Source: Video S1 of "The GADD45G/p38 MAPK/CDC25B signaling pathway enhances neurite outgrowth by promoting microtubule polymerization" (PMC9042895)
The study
The authors use neurons grown from human induced pluripotent stem cell-derived neural stem/progenitor cells (hiPSC-NS/PCs) to ask whether GADD45G, p38 MAPK and CDC25B signalling has a role in neurites. One tool is RK-682, a phosphatase inhibitor that prevents tyrosine dephosphorylation of p38.

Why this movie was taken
It belongs to a test on cells that had already begun to differentiate as single cells rather than as neurospheres. On day 5 after induction of neuronal differentiation, DMSO (the vehicle control, if this is Video S1) was added and the cells were cultured for 48 h under time-lapse. It is a single greyscale panel of transmitted light, phase-contrast in appearance, with no fluorescent marker. No clock or scale bar is visible in the frames seen, and the frame interval is not stated.

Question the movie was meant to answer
What happens to the neurites of these neurons over the 48 h after the addition?

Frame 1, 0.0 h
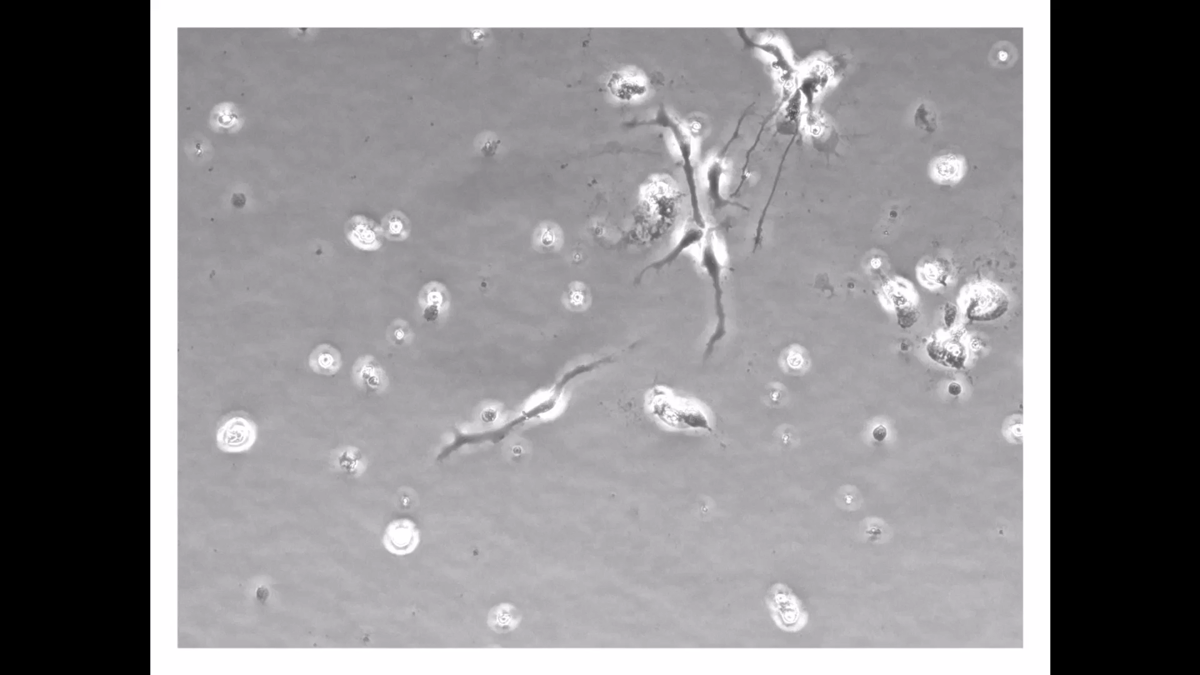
These are young human neurons, five days into differentiation from iPSC-derived neural progenitors and plated as single cells. Each neurite is held out by bundled microtubules and led by an actin-rich growth cone that adheres to the substrate, pulls and explores; its length at any moment reflects the balance between extension and retraction. The study asks whether p38 MAPK, a stress-responsive kinase activated by dual threonine/tyrosine phosphorylation, shifts that balance through GADD45G and CDC25B. RK-682 should keep p38 phosphorylated; if this is the DMSO culture, it shows how neurites behave when p38 dephosphorylation is left undisturbed.

At the start the neurons have already polarised. One isolated bipolar cell extends a thick process from each end of its soma, and a small group in contact with one another sends tapering processes outward, some with splayed or branched tips that are probably growth cones. A neighbouring cluster puts out long, thin neurites, one reaching well beyond the somata into open substrate. Many other cells are round, phase-bright and without processes, probably unattached, dying or dead, while granular clumps suggest degenerating cells. This sparse survival probably reflects the stress of dissociation, so the neurites have few partners and much free surface. Phase contrast reports shape, not p38 activity.

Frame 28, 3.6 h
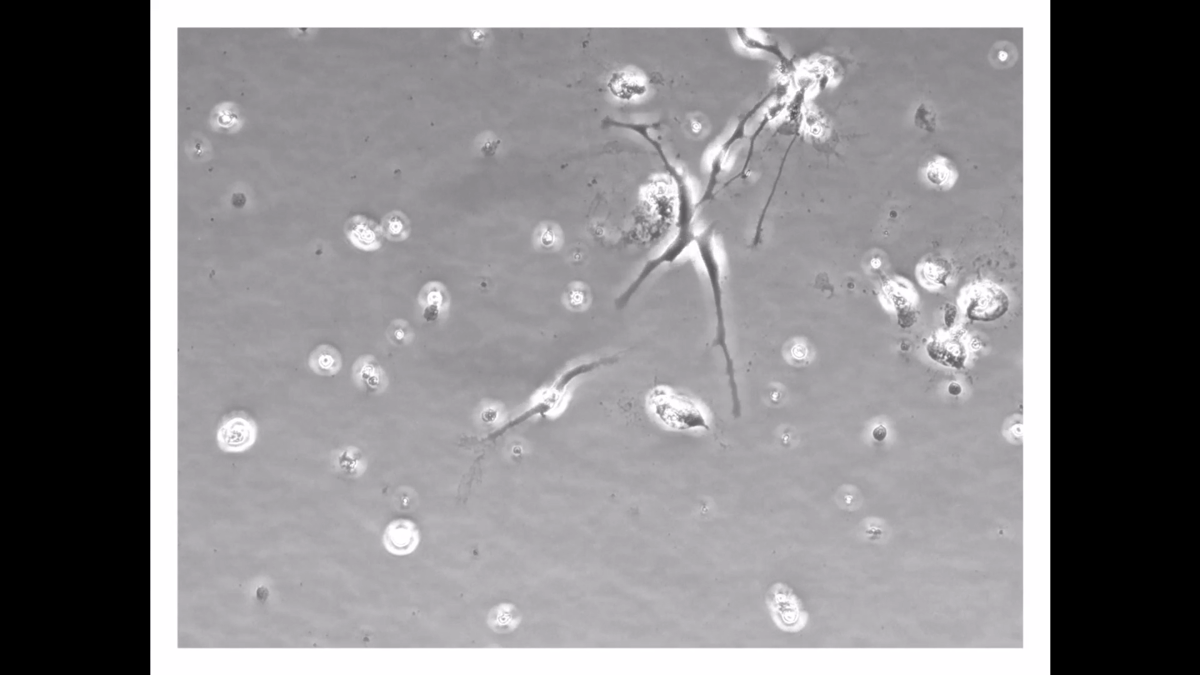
Extension and retraction run side by side here, so the culture shows no uniform response. In the contacting group, the longest process advances steadily into open substrate and straightens, consistent with a growth cone pulling against its adhesions while microtubules fill in behind; a second process beside it lengthens less. The isolated bipolar neuron does the opposite. Its leading tip splays and branches within the first hour or so and advances until 2.0 h, then is lost by 2.4 h, leaving faint strands on the substrate. Actomyosin contraction overcoming weak adhesion, with retraction fibres left behind, would explain that speed. Early degeneration is the other reading, because the soma becomes granular by about 3 h. p38 involvement cannot be judged from shape.

Cell bodies move too: the group's upper neuron shifts its soma along its process toward the shared junction, suggesting somal translocation, while its neighbour moves toward the nearby cluster. A fine process from that side comes to meet the group, although contact does not establish a synapse. The cluster's longest thin neurite scarcely changes.

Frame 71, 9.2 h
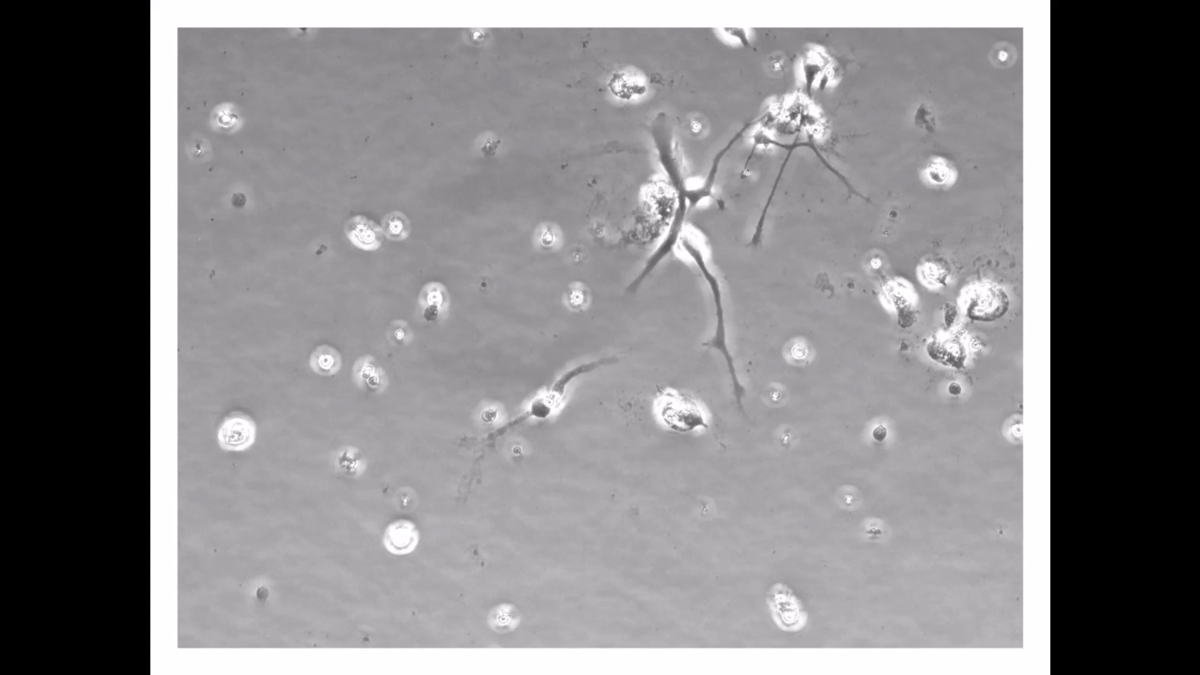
Somal movement and process remodelling now outpace net neurite growth. The group's upper neuron loses its branched leading process by 5.4 h as its cell body moves through the shared junction into the lower arm. A process stands along the same path again by 6.3 h and has thickened by 9.2 h. Regrowth over an adhesive trail is plausible, though it could belong to the incoming neuron. That neuron travels from the cluster side along the bridging neurite and reaches the junction around 6-7 h, reversing the earlier drift; this suggests microtubule- and actomyosin-driven translocation along a neighbour's process.

The group's longest process gains a little until about 5.4 h, then stalls, so its earlier advance was not sustained. A thin neurite runs out beneath the cluster from about 8 h and is long by 8.7 h, before the cluster loses its link to the neuron above at 9.1 h; released tension therefore did not start this outgrowth. The cluster's older long neurite hardly changes. The isolated bipolar cell moves almost nothing after about 4 h, and a smooth dome swells from its soma from 5 h. That fits injury better than a stable living neuron, although blebbing can be reversible in stressed neuronal cells (PMC10329692).

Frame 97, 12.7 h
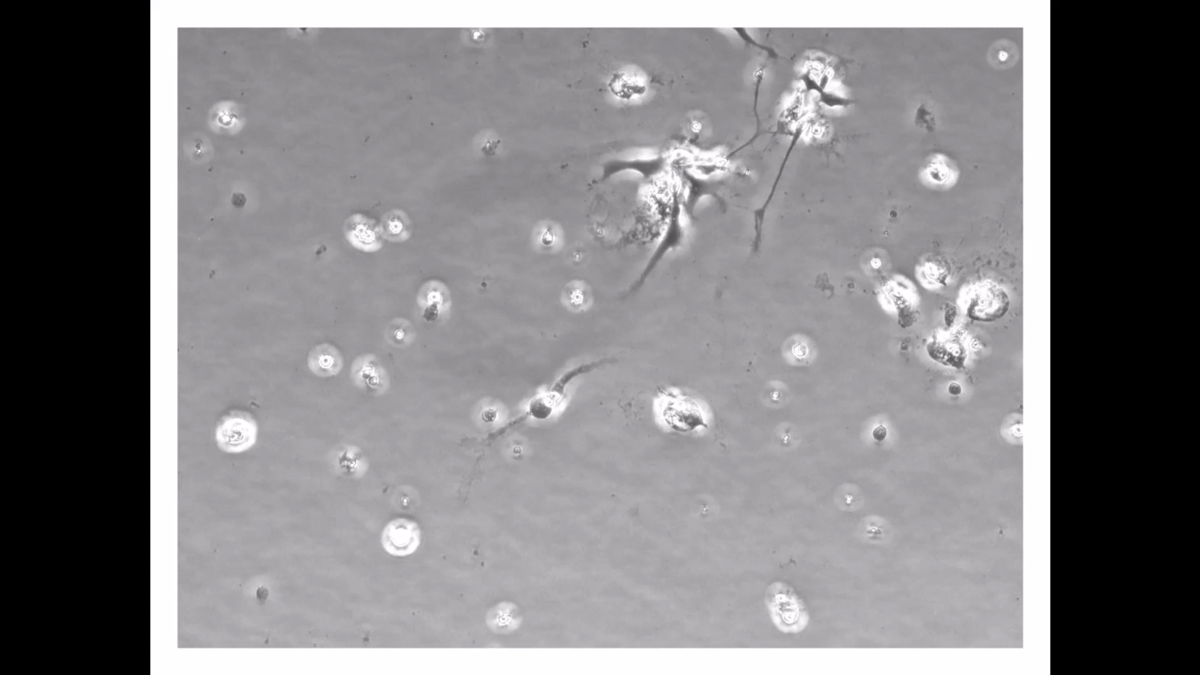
The contacting group is contracting into a compact aggregate, with retraction and cell movement outweighing outward growth. Its longest process first smooths and thins toward its tip, then disappears between one image and the next at about 10.7 h, while the soma at its base rounds up at the junction. Such abrupt loss suggests adhesion failure under actomyosin tension, with microtubule support collapsing; slow degeneration would more likely leave fragments. The cluster's newer outward neurite is also gone by 10.4 h, so that growth was transient.

A neuron leaves the cluster along the bridge and joins the group by 11.5 h, supporting neurite-guided migration. Neuron-neuron adhesion probably outcompetes weak substrate attachment, drawing cells together. Retraction is not universal: a neurite from above reaches the group, whose outer cells send out a new lateral process by 12.7 h. A group process meets the cluster's persistent long neurite from 11.8 h, but the link has largely faded by 12.7 h. The isolated bipolar cell shows no movement while the dome on its soma keeps enlarging, so it is probably dying and says nothing about how living neurites respond.

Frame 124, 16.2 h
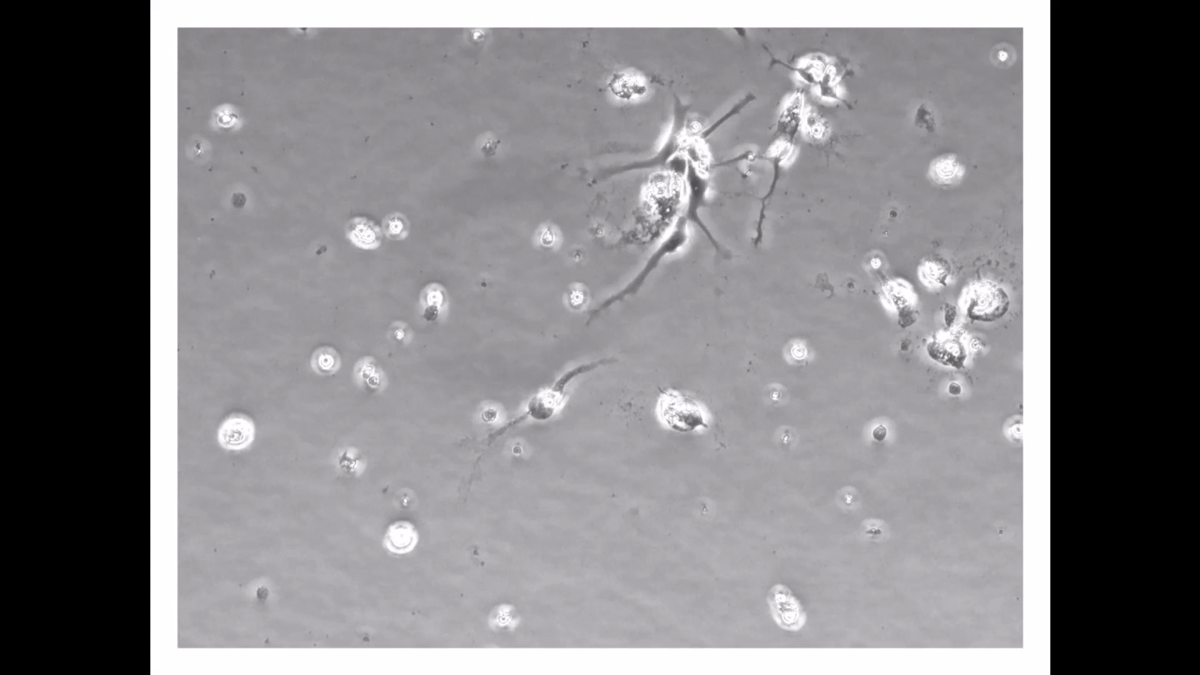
The aggregated group has switched from contraction to renewed outgrowth, so its neurons can still rebuild processes after retracting. Its lower neurite, which carries a swelling near its base that is probably a cell body, advances until about 14.5 h and gains little afterward, while a lateral process extends by 14.5 h, shortens through 15.6 h, then extends again. A process facing the cluster also appears, shrinks back and re-extends thicker by 16.2 h. Such cycling suggests growth cones repeatedly gaining and losing adhesion, with microtubules probably consolidating only some advances.

The bridging neurite's upper branch shortens from about 15 h and draws a small rounded body toward the group, evidence that the retracting process carries tension. Between 15.6 and 16.2 h, a soma leaves the cluster along its persistent long neurite while the tip barely moves. This fits translocation into an anchored leading process, so the neurite's shorter trailing length is not retraction. The isolated bipolar cell stays motionless, and the dome on its soma is about half as wide again as at 5.5 h. Swelling without movement supports a dying or dead cell, so it cannot show whether outgrowth is local.

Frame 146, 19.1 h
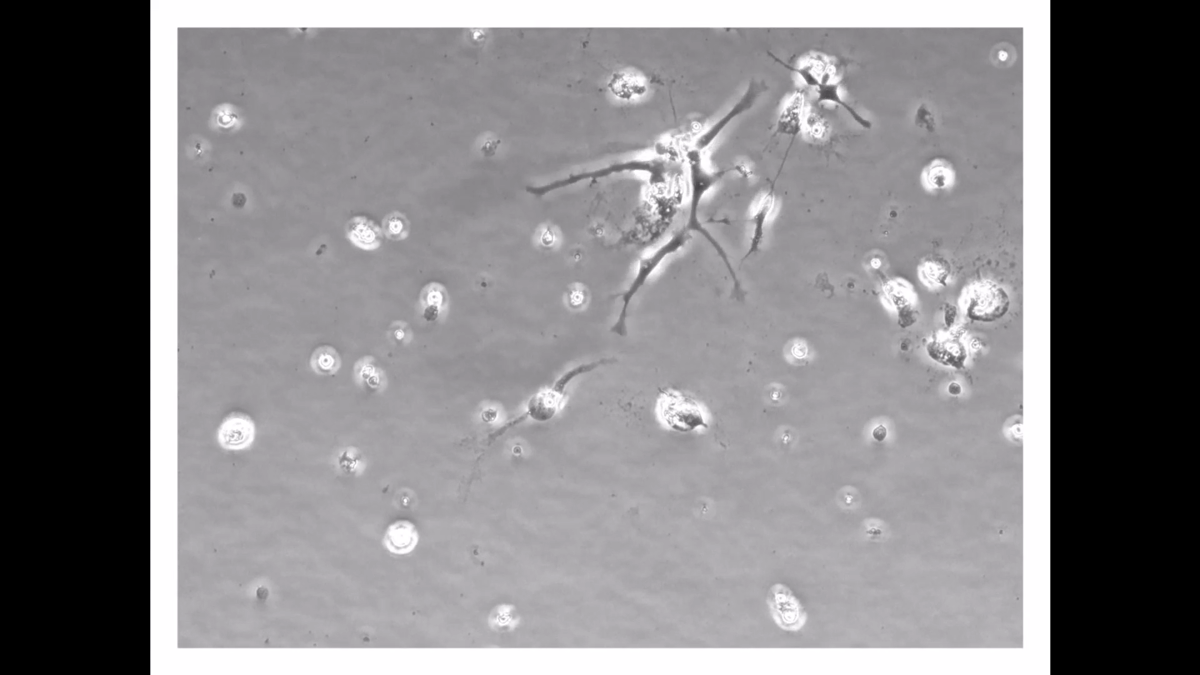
Outgrowth now dominates in the aggregated group, whose neurons rebuild several processes at once. The lateral process lengthens markedly, and the upper one facing open substrate thickens and spreads at its tip, consistent with microtubules filling the shaft behind an adherent growth cone. Gains remain selective: two neighbouring processes extend on the lower side, but after 18.2 h one shrinks to a short side branch while the other persists, perhaps through competition for cytoskeletal material or better adhesion. The short upward process thins to a thread, and the lower neurite changes direction more than length.

The neuron leaving the cluster keeps translocating along its leading process, drawing out a thin trailing process still attached to the cluster. Its tip advances only slightly, supporting the earlier reading of somal movement. The process that later shrinks to a side branch is the one that reached this tip: they still touch at 18.2 h and have parted by 18.6 h, so loss of the contact and loss of the neurite go together. A cluster cell also flattens and extends a new process from about 17.1 h, so outgrowth is no longer confined to the group.

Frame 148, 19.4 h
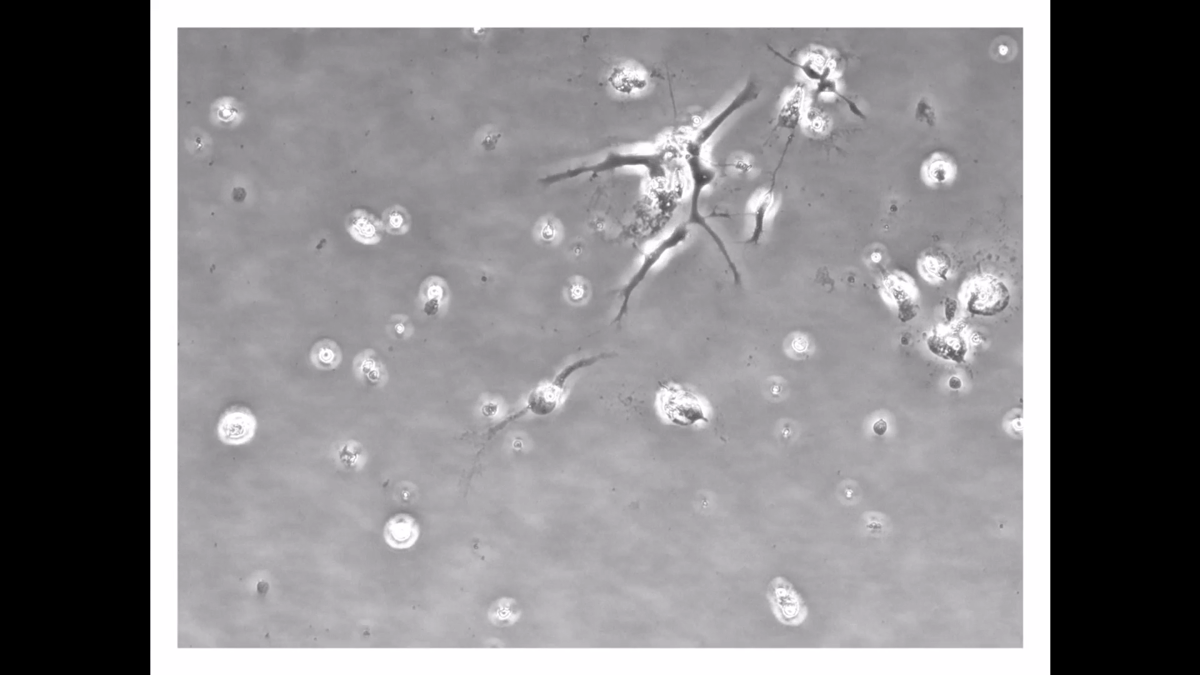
Several growth cones narrow or pull back within one image interval of about 24 minutes, interrupting the outgrowth of the previous hours. In the group, the lateral process, whose tip was already narrow, shortens modestly. The two lower processes lose their spread growth cones, end in narrow points and shorten slightly, and the upper process narrows a little at its tip. The migrating neuron's fine leading tip shortens while its soma barely moves, and the cluster cell's new process narrows behind its tip.

The shafts survive, so this looks like growth-cone collapse, probably loss of peripheral actin and adhesion with continuing actomyosin pull, rather than microtubule breakdown. In NG108-15 cells, collapse can likewise halt a neurite without retracting it (PMC3705140). Growth cones here have also narrowed and spread out of step in earlier hours, so part of the coincidence may be chance. A shared trigger is still plausible: the field jumps and the background changes in this same image, and the companion culture jumps at the same time point, which points to handling of the plate. Whether that acted on the cells is unproven. A fine strand still joins the short side branch to the migrating neuron, so their contact was not entirely lost.

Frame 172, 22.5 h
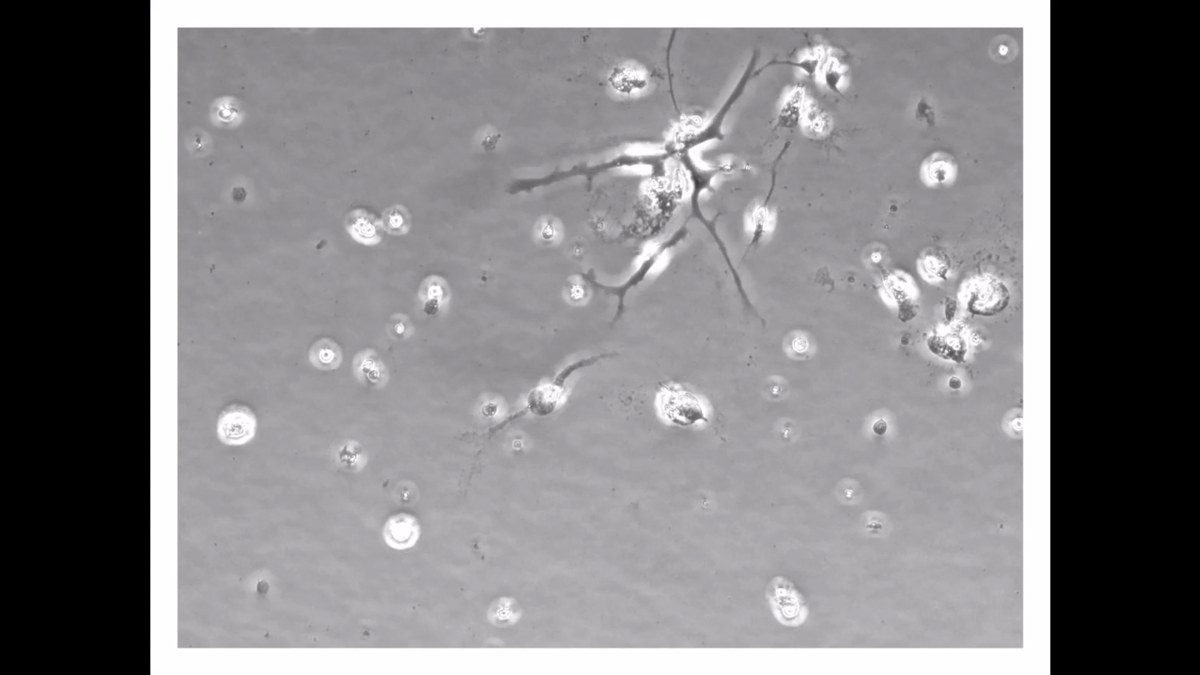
The growth cones recover within about an hour, so the narrowing at 19.4 h was a reversible pause on shafts that remained intact, probably still supported by microtubules. They recover out of step: the lateral process spreads its tip again by 19.8 h and passes its earlier reach by 20.2 h, while one lower process keeps a narrow tip until 20.2 h, then grows steadily from about 20.4 h. The upper process extends and the fine upward neurite thickens.

The other lower process twice extends toward the inert bipolar cell, at 19.8 and 21.0 h, and sprouts a side branch around 21 h. As the branch curves toward a rounded cell, the original tip withdraws, suggesting competition for cytoskeletal material or adhesion.

Contacts are also being tested. At 20.2-20.4 h the group's side process appears to pull the migrating neuron's trailing process sideways, but it has straightened by 20.6 h. Its soma hardly advances, so translocation has stalled. The cluster cell loses its outward process, then by about 22 h extends one that meets the group's upper process; whether the contact will last is unknown.

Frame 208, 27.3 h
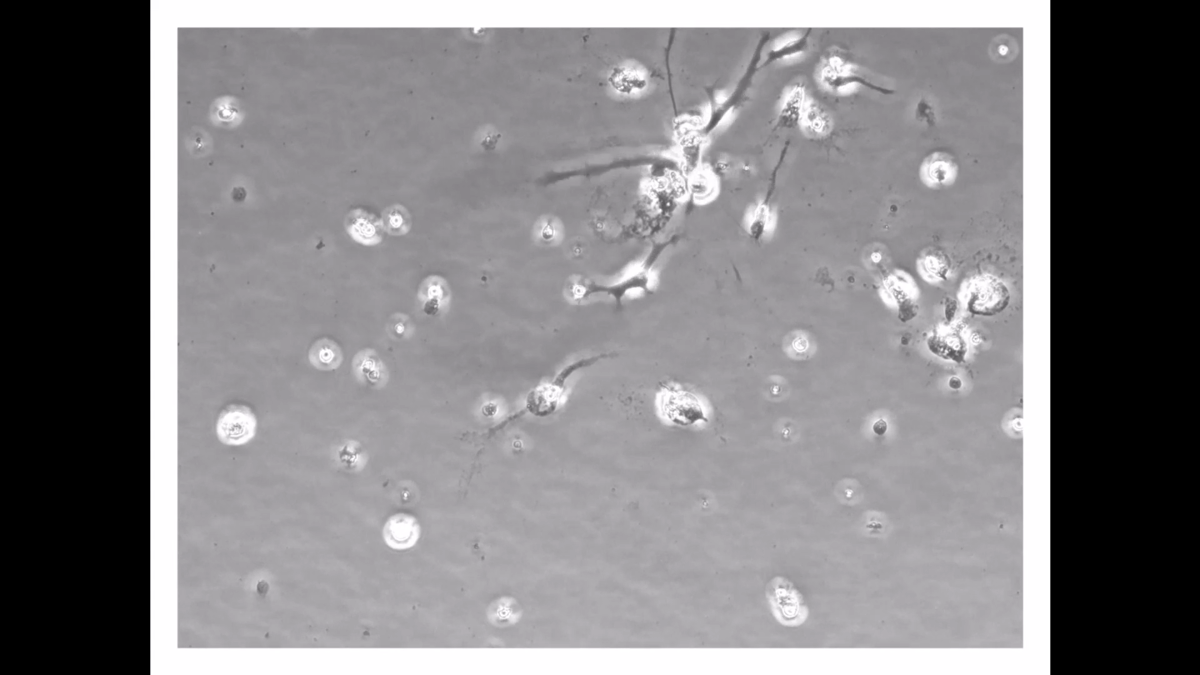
The group's neurons are remodelling by abrupt retraction, fast regrowth and cell-body movement. The lateral process vanishes between consecutive images at 25.3 and 25.7 h, yet a thinner one regrows along the same path by 27.3 h, perhaps guided by adhesive material left behind. The steadily growing lower process advances until about 24-25 h, forms a blunt tip by 26.5 h, then is lost. A rounded soma at its base and a short strand left on the substrate suggest rapid contraction with incomplete release.

The other lower process contains a bright swelling that shifts outward as the shaft behind it thins. It is probably a neuron translocating away from the group.

Contact between the upper process and the cluster precedes separation of the cluster's paired cells: by 27.3 h one soma lies beside the upper process, probably having travelled along the link, while its partner extends a neurite the opposite way. The stalled neuron's leading process shortens without its soma moving on. The isolated bipolar cell remains inert.

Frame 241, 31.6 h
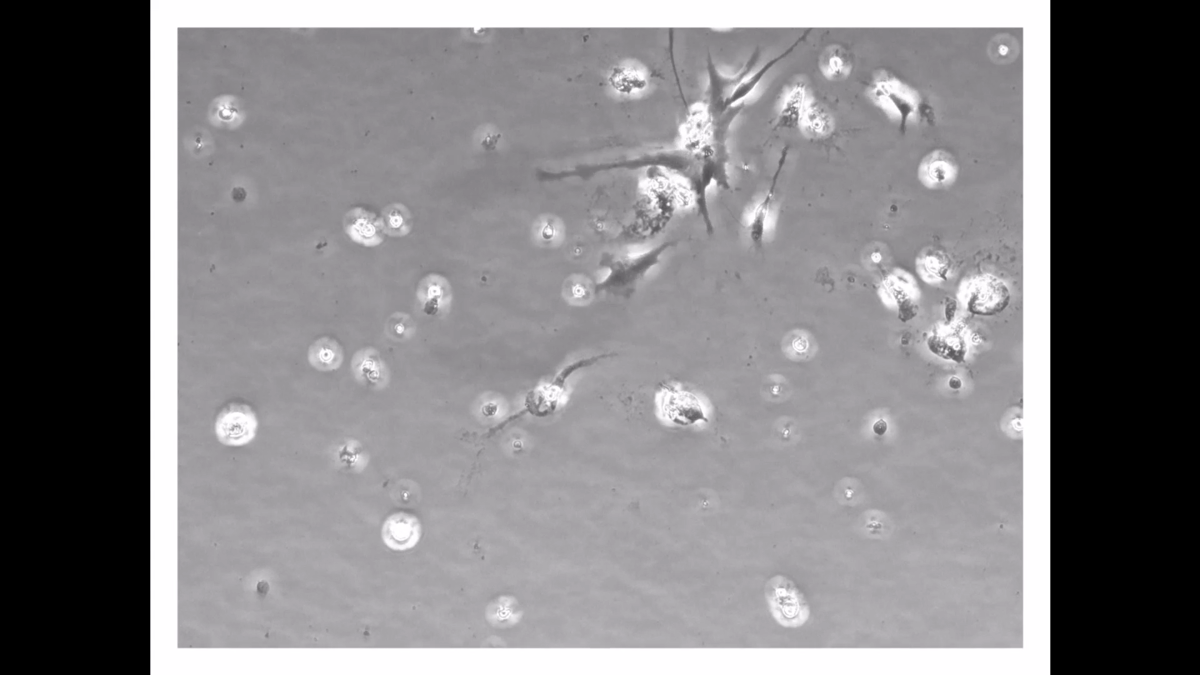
The group's rounded neuron recovers, so the contraction at 27.3 h was reversible rather than a step towards death. Its soma flattens by 28.0 h and sends a process back toward the abandoned strand within the next hour or so, supporting regrowth over adhesive remnants. The process forks around 29.5 h, then thins and shortens by 31.6 h, so adhesion again fails to secure the gain.

Beside it, the neuron leaving the group briefly extends a new tip, loses its link between 30.2 and 30.9 h, and flattens as a separate cell. This confirms that it is an independent neuron; its trailing process probably detached under tension. Along the upper process, cell bodies shift toward the group and spread, with several processes visible by 31.6 h. The former cluster cell translocates into its leading neurite, whose tip bends, leaving a rounded cell behind.

The regrown lateral process thickens and keeps its length, probably through microtubule consolidation. The stalled neuron stays in place, but its soma keeps changing shape as a living cell's does; the isolated bipolar cell shows no such activity.

